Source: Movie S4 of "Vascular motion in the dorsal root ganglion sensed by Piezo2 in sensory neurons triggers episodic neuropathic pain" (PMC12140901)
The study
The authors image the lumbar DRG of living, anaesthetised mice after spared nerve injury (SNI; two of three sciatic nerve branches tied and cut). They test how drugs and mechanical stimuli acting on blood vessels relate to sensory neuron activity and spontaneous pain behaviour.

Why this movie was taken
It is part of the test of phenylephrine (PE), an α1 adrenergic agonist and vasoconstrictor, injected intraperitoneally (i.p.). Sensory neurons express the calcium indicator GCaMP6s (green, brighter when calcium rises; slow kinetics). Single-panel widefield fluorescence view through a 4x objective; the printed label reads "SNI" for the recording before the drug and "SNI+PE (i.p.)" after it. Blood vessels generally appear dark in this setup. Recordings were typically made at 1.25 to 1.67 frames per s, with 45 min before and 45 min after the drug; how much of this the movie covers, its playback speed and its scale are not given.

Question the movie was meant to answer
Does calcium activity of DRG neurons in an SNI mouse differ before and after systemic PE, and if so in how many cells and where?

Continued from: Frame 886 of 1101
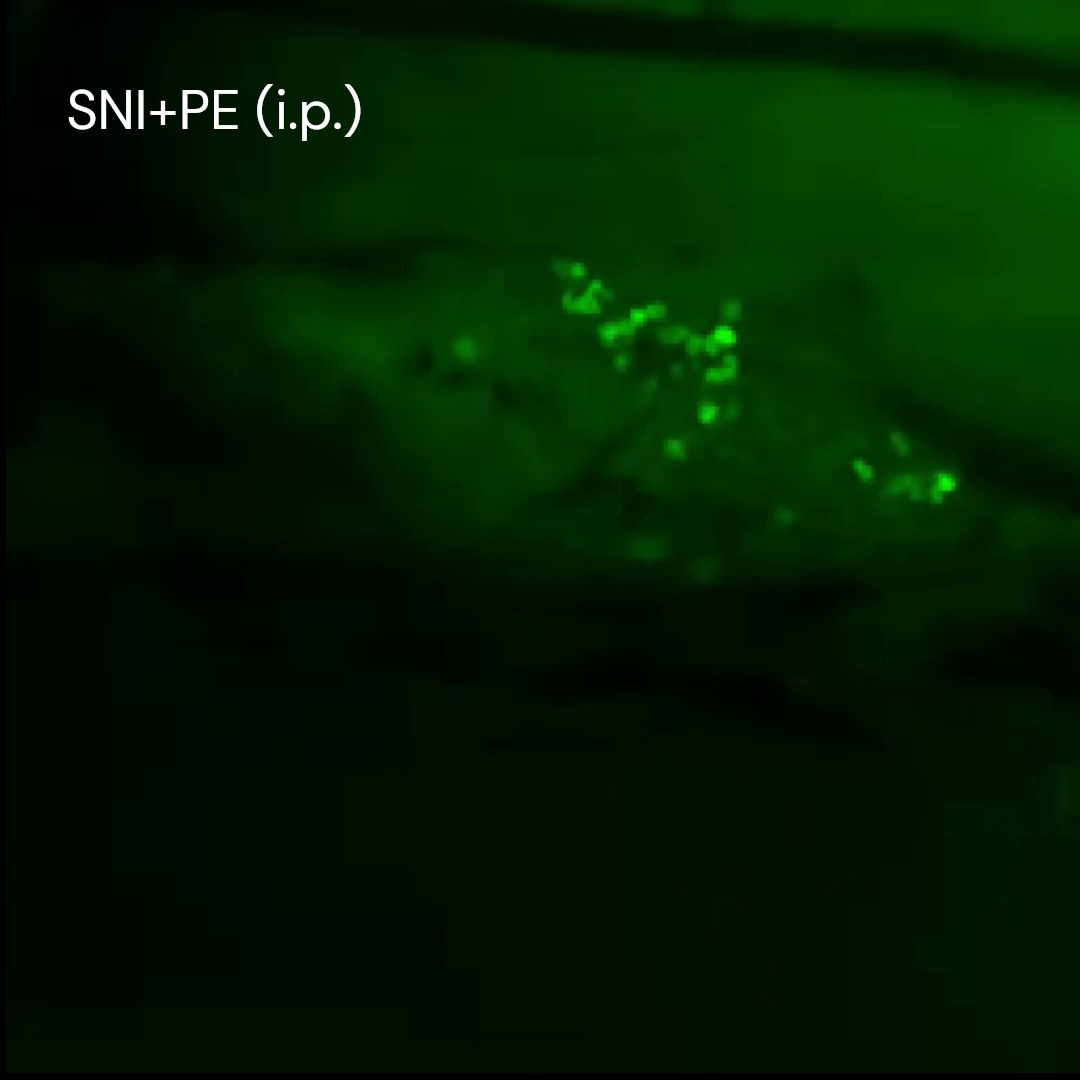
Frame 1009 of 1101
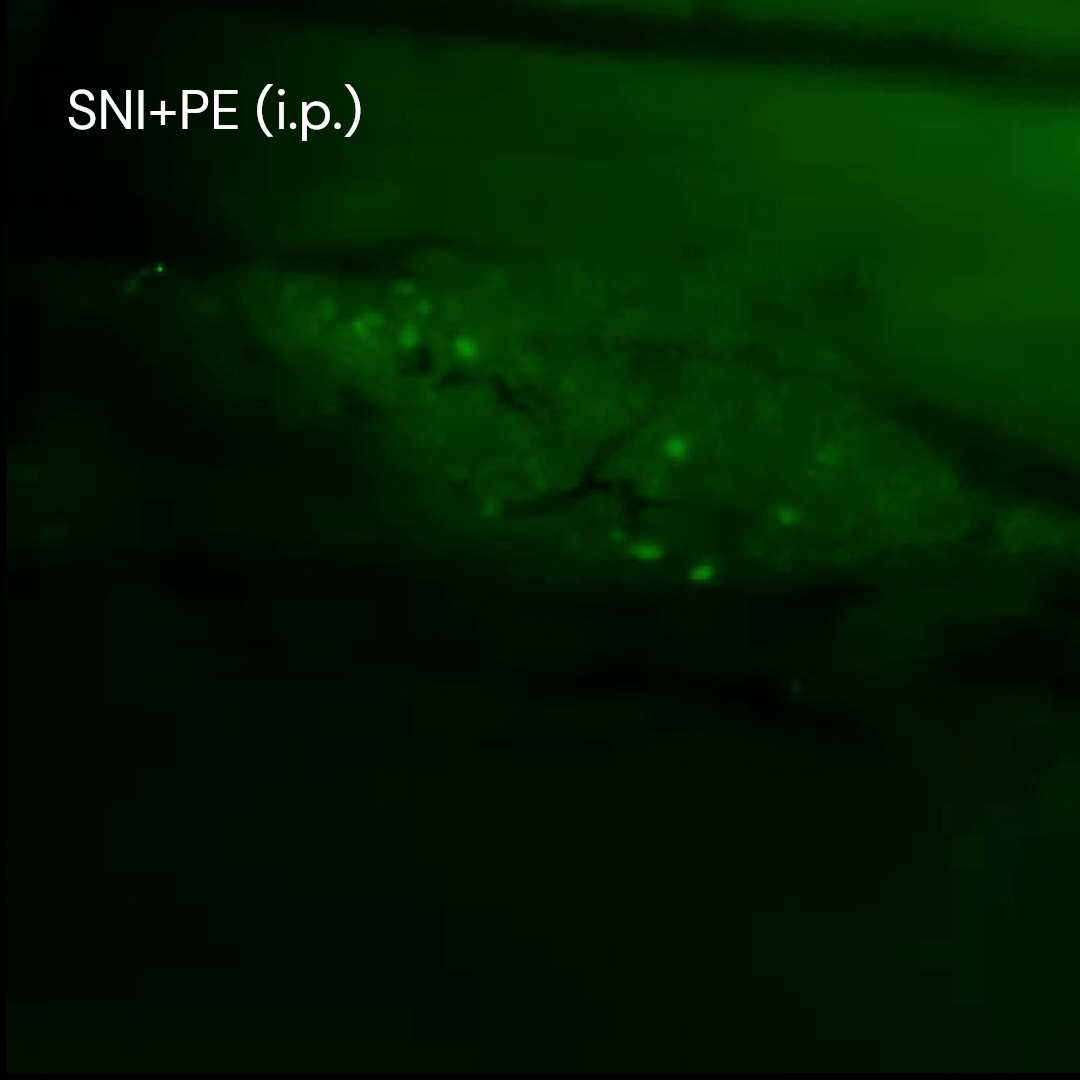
The second post-PE burst keeps recruiting, then subsides in sequence. The far-end group roughly doubles to about ten somata, more neurons light between the marginal group and the tortuous vessel, and a few light in the gap between the margin and the far end. Signal then appears in the tissue extending beyond the far end, while the marginal neurons are already dimming. In all, about 35 neurons take part, and they occupy the neighbourhoods of both pre-PE groups, which had fired separately. Because the gap cells join after both ends are active, they don't look like the route that carried the burst across; a shared drive with differing thresholds or delays fits better, perhaps with local coupling.

Both groups then lose GCaMP6s signal gradually, as expected when firing slows and calcium is extruded. Late on, about six somata around the end of the tortuous vessel rise one after another over some 20 frames. They were near rest during the burst just ended, and several lie where neurons fired in the first post-PE burst, so this is probably a new, smaller episode. A focus change contributes: bright cells on the opposite margin sharpen at the same time, while the steady soma beyond the crossing vessel softens and dims. It also prevents any reading of vessel constriction.

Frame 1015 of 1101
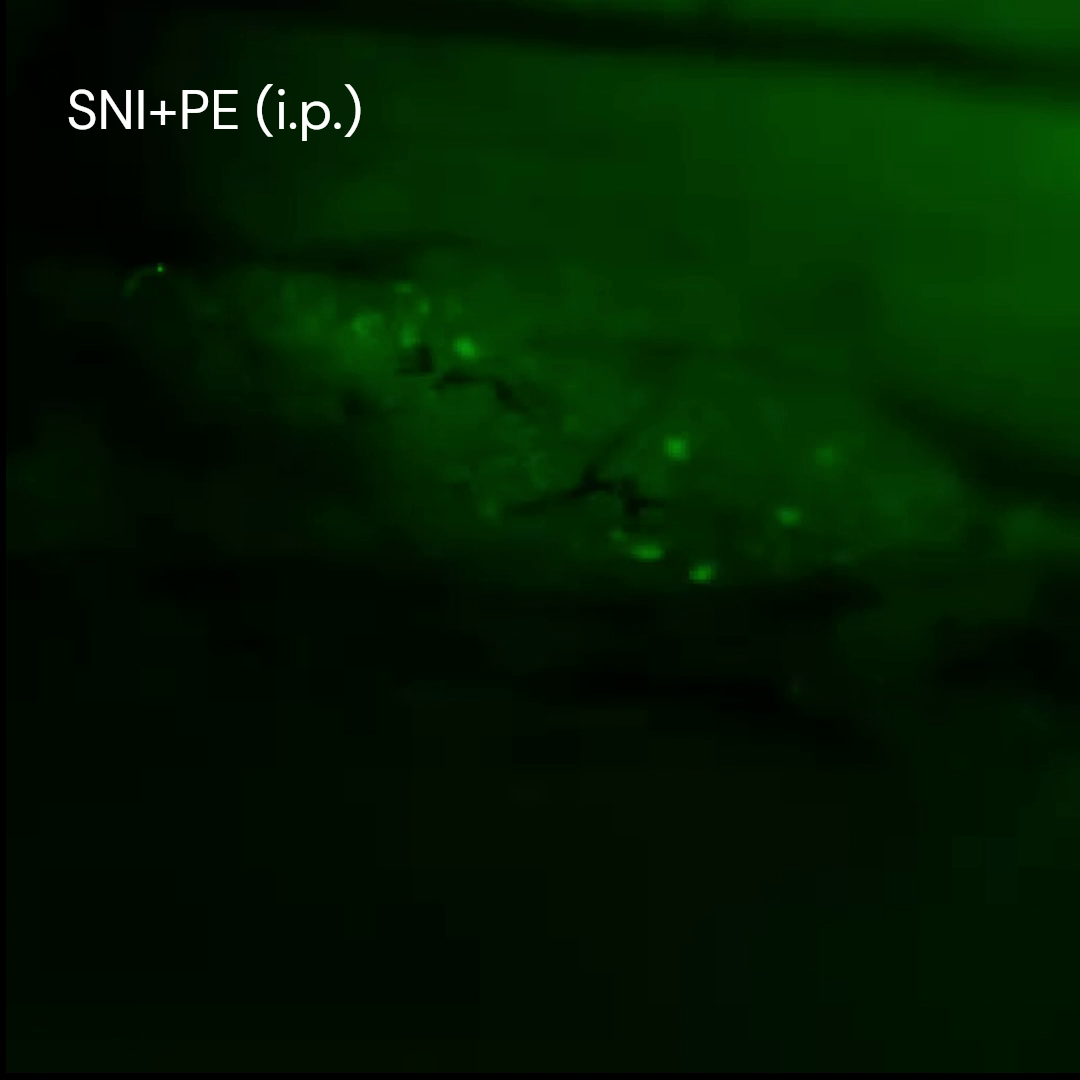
The ganglion shows no new recruitment over these few frames: the neurons that were lit keep their calcium, and no further somata join. The small group around the end of the tortuous vessel stays visible even as fine texture is lost across the tissue, so these are genuinely bright cells and not just an effect of sharper focus. Their signal has levelled off, which fits a small episode at or just past its height. Residual calcium from the last large burst would fit poorly, because these cells took no part in it, and a high baseline fits poorly because they rose only recently.

The steady soma beyond the crossing vessel and the bright cells at the margin by the branched vessel also hold. A faint soma toward the far end nearly disappears and then partly returns along with the texture, probably through compression, so it can't be counted as a calcium transient. The vessels keep their course with no clear change in calibre.

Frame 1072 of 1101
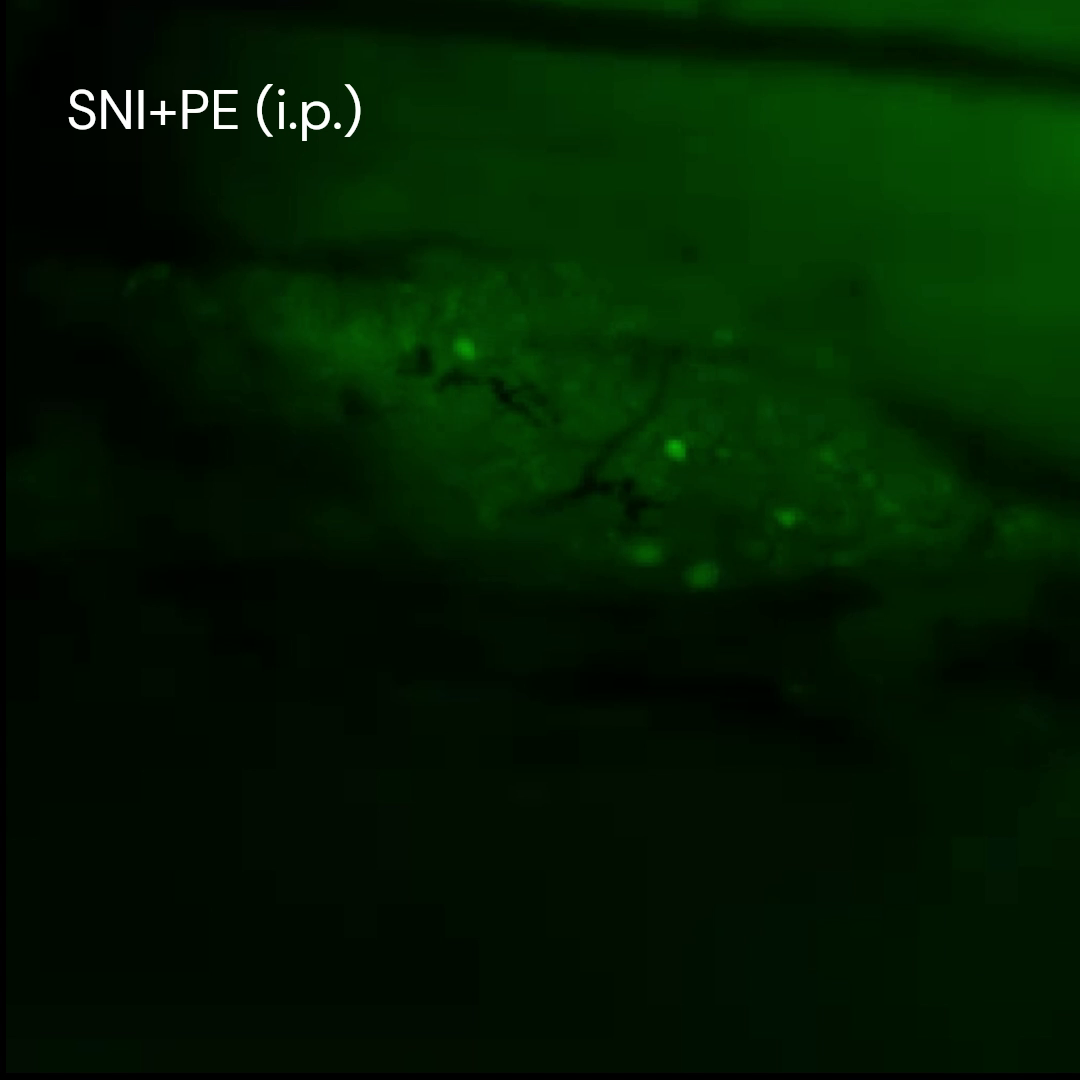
The ganglion stays in a quiet phase: no new group of neurons is recruited, and the small cluster around the end of the tortuous vessel fades over the interval, though not yet fully to rest. The steady soma beside this cluster stays bright and compact, and the tortuous vessel is at least as sharp as before, so the fading probably reflects falling calcium as firing slows or stops. With its staggered rise, plateau and gradual decline, this looks like a third post-PE episode, much smaller than the two before it.

A focal shift contributes elsewhere. The marginal somata near the branched vessel broaden and dim together, while faint somata toward the far end and the crossing vessel sharpen. The far-end cells therefore can't be counted as newly firing, nor the vessel's clearer outline as constriction. The soma beyond the crossing vessel also remains bright, again separating sustained signal from the post-PE bursts.

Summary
Sensory neuron somata in the injured DRG sit mostly near resting calcium, then fire in bounded clustered bursts. Spiking admits calcium and GCaMP6s brightens; extrusion and slow indicator decay then dim it. Before PE, about 15 neighbours fired between about frames 20 and 120. A smaller burst of six or seven began near 220, re-using at least three of the same cells, held to 259 and gave way to a separate marginal group by 322, which faded by 385. One soma flashed briefly near 339 and its site again near 397, and a site beyond the marginal band near 405.

The post-PE recording, in view by 502, opened with a few steadily bright somata. About 25 neurons then fired on the tortuous-vessel side, peaking near 571, with a few more in the other half, followed by recovery by 757. A second burst began near 857, was still recruiting at 886, reached about 35 neurons and subsided by about 1009. A small group of about six rose near 989 to 1011 and was fading at 1072. Staggered recruitment at separate sites fits a shared drive or several local triggers. Frames can't be converted to real time.

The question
The movie answers partly. Activity differs: pre-PE bursts involved about 15, six or seven, and three or four neurons in local patches (frames 20 to 120, 220 to 300, 305 to 360), whereas the two large post-PE bursts recruited about 25 and 35 (530 to 628; 857 to 980). The first filled the tortuous-vessel side before most of the few cells in the other half; the second ran along the margin by the crossing vessel and at the far end, covering both pre-PE neighbourhoods. PE as the cause remains unproven: this is one animal, without a vehicle control, and counts are approximate. The ganglion shifted between recordings, and its tortuous-vessel end was about twice as bright afterwards, so earlier activity there could have been missed. Another SNI recording from the study, not described as PE-treated, shows a cluster of about 20. A few somata were steadily bright only after PE, but such cells also occur in an SNI recording without PE. The crossing vessel was no narrower after PE, so constriction is not shown here.

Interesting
First, separate groups fire in one episode without a lit bridge: the far-end group starts within about eight frames of the margin, and gap cells join later (857 to 919). This could mean a common drive with differing thresholds. Confidence is moderate, since deeper cells are unseen. Faster volumetric imaging, with sympathetic block or gap-junction inhibitors, would test it.

Second, bursts re-use neurons and neighbourhoods. At least three cells fire in both early pre-PE bursts (61 and 249), and the late small group lies largely where the first post-PE burst fired (571 and 1005), yet the leading cell and the membership change. This fits a fixed set of excitable neurons, perhaps those contacted by sympathetic sprouts, which in other work are far more often spontaneously active (PMC3152901), reached by a variable trigger. Confidence is fairly high within a recording and low across the drug, where the tissue moved. Registered single-cell traces with sympathetic fibres and vessels labelled would test it.

Third, the somata beside the tortuous vessel and beyond the crossing vessel stay bright from 502 to 1072, apart from a focus dip near 1005. A marginal soma near the branched vessel is dark at 502, rises to about 671 and never fully recovers. Some neurons may hold raised calcium through tonic firing or stress. Confidence is low, because focus and indicator content could contribute. Ratiometric imaging, electrophysiology and injury markers such as ATF3 would help.

